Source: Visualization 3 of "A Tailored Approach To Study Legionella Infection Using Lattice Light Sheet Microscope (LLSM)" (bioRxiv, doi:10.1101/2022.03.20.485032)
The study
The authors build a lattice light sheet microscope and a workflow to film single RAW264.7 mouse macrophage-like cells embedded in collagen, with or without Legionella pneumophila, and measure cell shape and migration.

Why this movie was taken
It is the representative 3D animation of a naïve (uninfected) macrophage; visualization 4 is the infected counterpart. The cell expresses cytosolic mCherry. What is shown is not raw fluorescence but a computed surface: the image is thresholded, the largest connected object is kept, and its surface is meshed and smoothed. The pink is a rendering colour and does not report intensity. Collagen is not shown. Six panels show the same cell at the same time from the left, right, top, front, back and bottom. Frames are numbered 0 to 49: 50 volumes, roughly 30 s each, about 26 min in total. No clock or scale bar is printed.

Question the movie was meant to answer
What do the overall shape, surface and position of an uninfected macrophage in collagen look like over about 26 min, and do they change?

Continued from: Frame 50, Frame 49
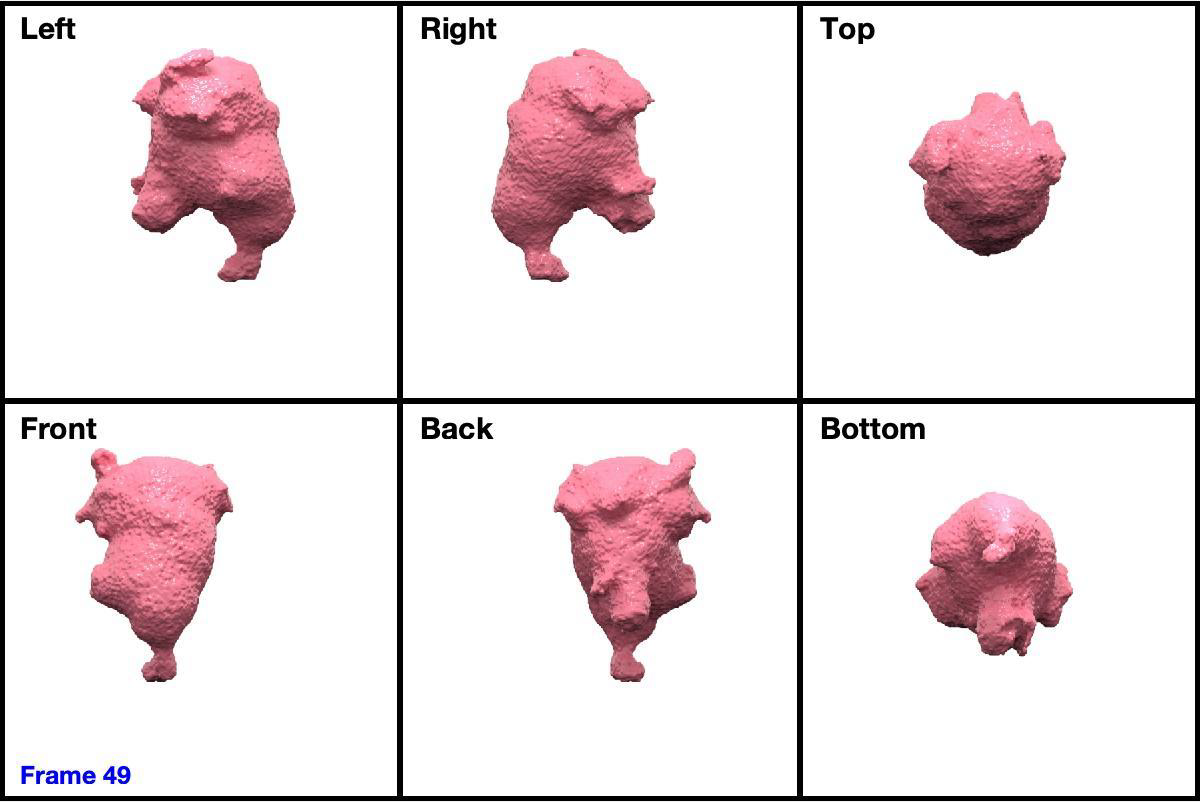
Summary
An uninfected macrophage in collagen reshapes by pushing processes out and drawing others in while cytoplasm moves between them. Branched actin probably drives the pushing and cortical myosin II the withdrawal, but neither was imaged.

At the start the cell has a domed body with a blunt lobe on one side and a thin process on the other. It withdraws the lobe and, by about 5 min (frame 9), has extended a branched leading process downward. Its body follows by about 6 min. A sideways turn near 7 min and a broad, back-directed base near 10.5 min (frame 20) are both abandoned. The bulk then begins to creep back upward while both ends hold their places, and by about 16 min protrusion has moved up to the former rear. From about 17 min the base pulls in and the whole body relocates upward, with a transient front wedge near 18 min (frame 35), until this slows after about 22 min. By 26 min (frame 49) the cell has a high, broad body, a new lower back arm and a narrow-necked foot.

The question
The movie answers this clearly for shape, and partly for surface and position. The macrophage's shape changes continually, from lobed (frame 0) to waisted (9), pear-like (20), angular (35) and broad-topped (49). Blunt lobes, ragged ledges and knobbed arms come and go, often within one to two minutes, but smoothing hides filopodia and thin ruffles, and narrow necks can drop out. The whole outline also shrinks and rebounds by about a fifth around frames 15 and 17, so the quickest changes there may not be real. In the companion movie the infected cell is more compact, filling about 93% of its convex outline against about 86% here, though that is one cell each and rendered at a different size.

The body's midpoint moves down by roughly two thirds of a cell length by about frame 20, then recovers most of that, about four fifths, by frame 49. Net displacement is therefore much smaller than the path travelled. Top and base often move at different times, so sample drift alone does not explain it. Without a scale bar or drift control, speed cannot be stated, and one cell cannot define the uninfected population.

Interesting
1. The cell reverses its axis: the rear of frames 9–20 becomes the advancing end by frames 32–41. This could mean polarity is short-lived without a chemoattractant, or that lasting contacts pull the body back. In neutrophil-like cells in collagen, Arp2/3-dependent pseudopods promote turning but are not needed for movement [PMC5614560], so frequent new arms could favour reversal. I am fairly sure of the reversal but unsure of its cause. Bead-corrected tracking with actin and myosin reporters, with and without a gradient of C5a, toward which RAW264.7 cells migrate [PMC4980032], would test it.

2. Emptied processes seem to be reused: the rear tail swells over frames 11–12 and the back arm refills over frames 35–38. Retained scaffolds or contacts may guide cytoplasm back. I am moderately sure, because thresholding exaggerates thin necks; the tail's later apparent refilling, at frames 15–16, coincides with a rebound of the whole outline and is weak evidence. Membrane and actin labels, photoactivated cytosolic protein, and Arp2/3 or myosin inhibition would distinguish flow from new protrusion.

3. A waist or cleft recurs (frames 9, 32, 38), then softens. It could be a cortical contractile ring, a collagen pore, or the edge of the nucleus. I am sure it recurs but not what makes it. Collagen reflection imaging with nuclear and myosin labels would tell.

